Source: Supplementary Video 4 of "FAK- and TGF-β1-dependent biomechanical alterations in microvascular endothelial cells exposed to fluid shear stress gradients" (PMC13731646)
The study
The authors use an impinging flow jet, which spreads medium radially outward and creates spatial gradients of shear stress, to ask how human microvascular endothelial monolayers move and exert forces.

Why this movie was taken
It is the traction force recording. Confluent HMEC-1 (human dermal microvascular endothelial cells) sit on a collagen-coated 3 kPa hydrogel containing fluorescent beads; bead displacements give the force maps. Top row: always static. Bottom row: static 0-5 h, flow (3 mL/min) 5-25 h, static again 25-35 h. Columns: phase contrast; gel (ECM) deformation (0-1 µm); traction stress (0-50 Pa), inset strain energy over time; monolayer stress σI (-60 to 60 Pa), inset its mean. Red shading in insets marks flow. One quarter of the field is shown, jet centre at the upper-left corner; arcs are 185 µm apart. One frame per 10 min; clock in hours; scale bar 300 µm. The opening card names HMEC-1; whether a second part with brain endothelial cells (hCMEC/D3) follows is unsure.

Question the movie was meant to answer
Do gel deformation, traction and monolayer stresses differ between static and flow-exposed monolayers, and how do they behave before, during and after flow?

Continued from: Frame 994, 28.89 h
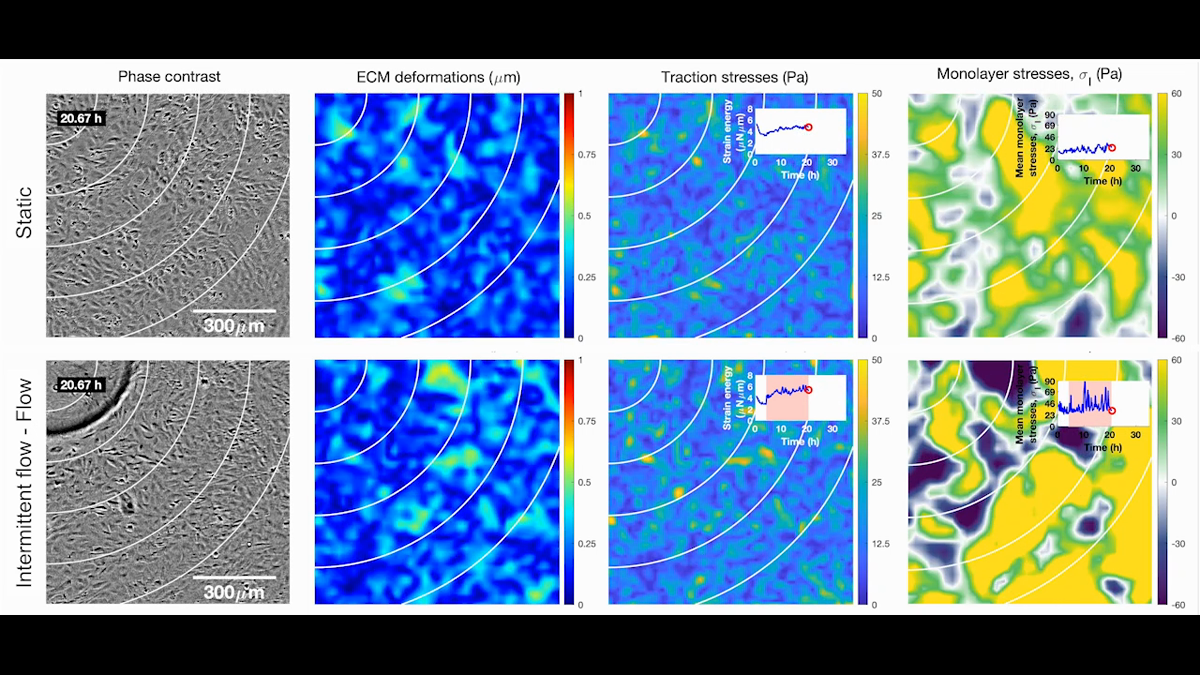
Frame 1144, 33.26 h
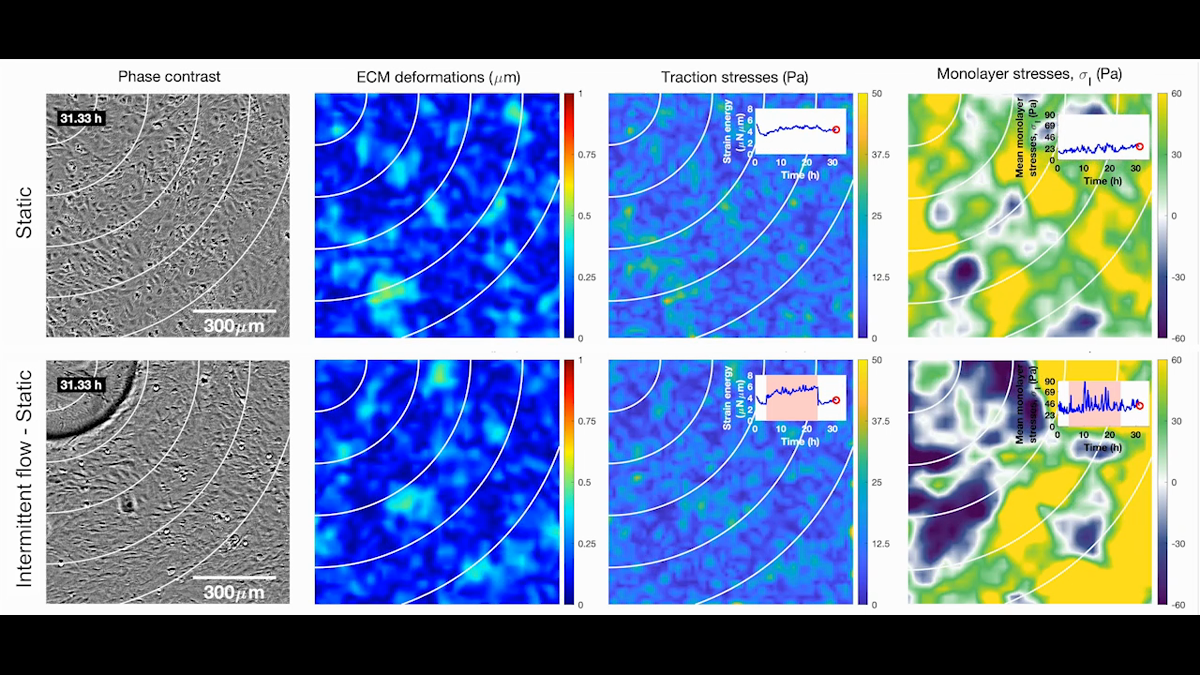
The brain endothelial sheet loses its flow-induced force almost as soon as the jet stops at about 24.2 h, unlike HMEC-1, which held its force for hours. Its strain energy had crept up to nearly 6 and drops to about 2.7, its level just before flow, within about 10 min, as deformed gel patches shrink and traction spots fade. It then recovers slowly to about 3.6 by 31.33 h, while the static sheet stays just above 4.

Such a fast drop could reflect quick myosin dephosphorylation with little lasting reinforcement of stress fibres and adhesions. Force that switches on and off with the jet also raises the question of direct loading, but in the study's cell-free control the same jet left the gel nearly still, with displacements near 0.01 µm, against a fall of about 0.06 µm here. A small flow-related measurement shift is not excluded. The large tension spikes also end with flow, although mean tension still drifts between about 30 and 55 Pa.

Compression returns near the jet centre within half an hour of the stop, spreading from about a quarter to two thirds of that zone, and tension persists farther out. A similar pattern was present before flow, so the jet probably held this compression back rather than caused it. The compressed pocket far from the jet fades and returns.

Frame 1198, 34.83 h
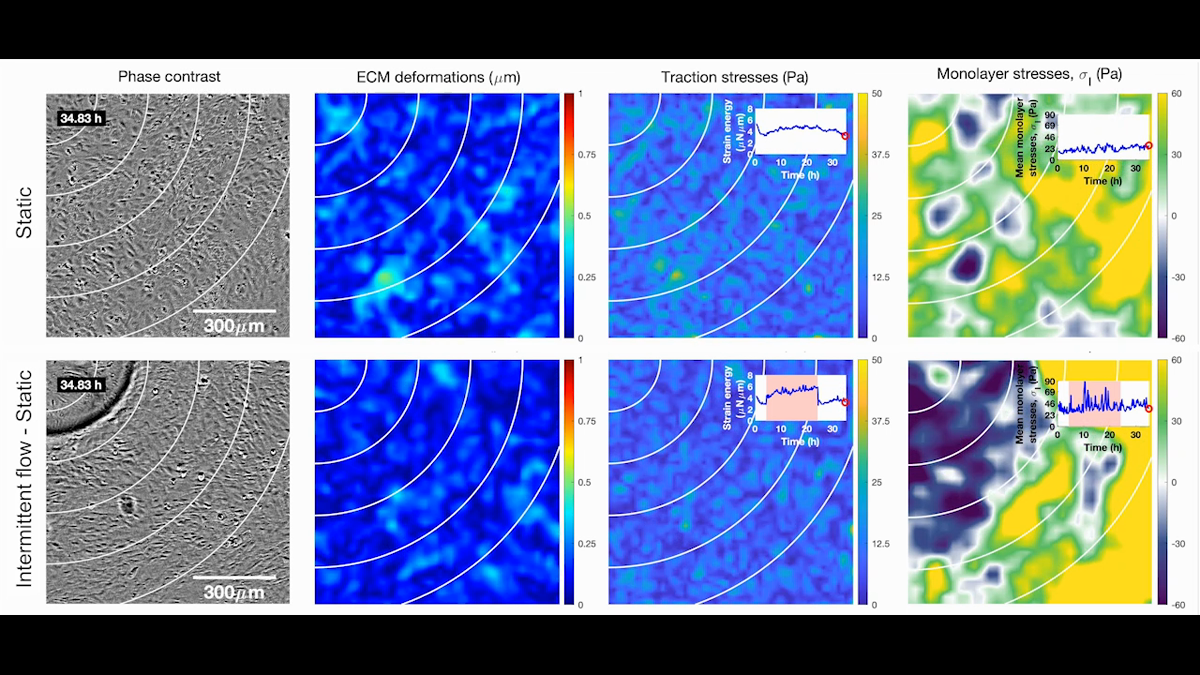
The brain endothelial sheet stays at low contractility after flow and keeps little force residue, unlike HMEC-1. Between 31.33 and 34.83 h on the movie's clock, its strain energy briefly touches about 4.3 and then slips from about 3.6 to 3.2, still slightly above the 2.8 it had just before flow, as deformed gel patches fade. The static sheet falls more, from about 4.4 to 3.2, so this late decline is probably shared culture ageing or medium depletion rather than continued recovery from shear.

Stress is still redistributed while the cells pull weakly. Compression near the jet centre first thins as mean tension rises above 50 Pa by 33.17 h, then spreads into one broad domain as mean tension falls to about 35 Pa. Tension persists farther out. Small pulls probably became biased in direction, letting compression accumulate across junctions, although slight gel drift could do the same. Compression sat near the jet before flow as well, so this is a return of the sheet's own pattern without flow, not a direct shear effect.

Neighbouring cells lie somewhat more parallel than before flow, but in one shared direction that is neither radial nor around the jet, so it is not clear shear alignment.

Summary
Endothelial cells pull on their matrix with actomyosin through adhesions and share tension across junctions; gel strain energy records the pull that reaches the matrix. On the movie's clock, the HMEC-1 flow sheet stepped up within about 20 min of flow onset at 5 h (strain energy about 46 to 66), climbed to about 130 by 24-25 h, and peaked near 140 at 28 h, three hours after flow stopped. It then relaxed to about 60-70, still above its pre-flow level. Mean tension followed, from about 49 to 88 Pa and back to the mid-60s. The static sheet stayed between about 33 and 52 on both measures.

The brain hCMEC/D3 sheets stored over ten times less energy here, but HMEC-1 in another recording of this study also stored only about 4-9, so this is not a reliable cell-type difference. Flow, from about 4.2 to 24.2 h, raised it at once from about 2.8 to 4.4 and then to nearly 6; it fell back to 2.7 within about 10 min of stopping. Mean tension showed brief spikes but no clear sustained rise. Shear probably activates existing myosin in both lines, with slower reinforcement mainly in HMEC-1. The movie shows neither molecule nor structure.

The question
Partly answered. Gel deformation, traction and strain energy rise under flow relative to each sheet's own baseline, clearly in HMEC-1 (7.16, 11.52 h) and modestly in hCMEC/D3 (24.53, 28.89 h). After flow, HMEC-1 relaxes with a lag of hours and keeps a residue (15.89, 17.37 h), whereas hCMEC/D3 drops almost at once (33.26 h) and keeps little (34.83 h). Mean monolayer stress rises and relaxes in HMEC-1, but mostly spikes in hCMEC/D3. Direct gel loading is unlikely, because the study's cell-free gel barely moved under the same jet. Near the jet centre, compression turned to tension in HMEC-1 during flow and stayed so, and eased during flow but returned after it in hCMEC/D3; no shear-ordered rings appear. Each condition is one quarter field of one sheet, the paired sheets differed at the start, and the static HMEC-1 sheet also declined after 25 h.

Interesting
1. HMEC-1 holds its force for about three hours after flow stops, with a late rebound. A vehicle-treated HMEC-1 sheet in another movie of this study also kept pulling, and even rose, for 5 h after flow, so the persistence is probably real. A short mechanical memory is a guess. With a ROCK inhibitor strain energy stayed near zero, whereas with a FAK inhibitor it still rose, so ROCK-driven contraction is a better candidate than FAK signalling. Test: add the ROCK inhibitor at the moment flow stops and image phospho-myosin, actin and paxillin.

2. HMEC-1 force rises in two phases, a fast step and then a climb that steepens after about 14 h. This could be rapid myosin signalling followed by remodelling or gene expression. Confidence is moderate, as cell density could contribute. Test: block transcription or translation, count nuclei, and repeat.

3. In hCMEC/D3, brief tension spikes during flow mostly lack matching strain energy, and compression near the jet returns within half an hour of flow stopping. Small pulls could change direction together across junctions, but gel drift, focus shifts or edge effects may explain it. Confidence is low. Test: correct for drift with fixed beads, map the full field, repeat with more sheets, and disrupt VE-cadherin.

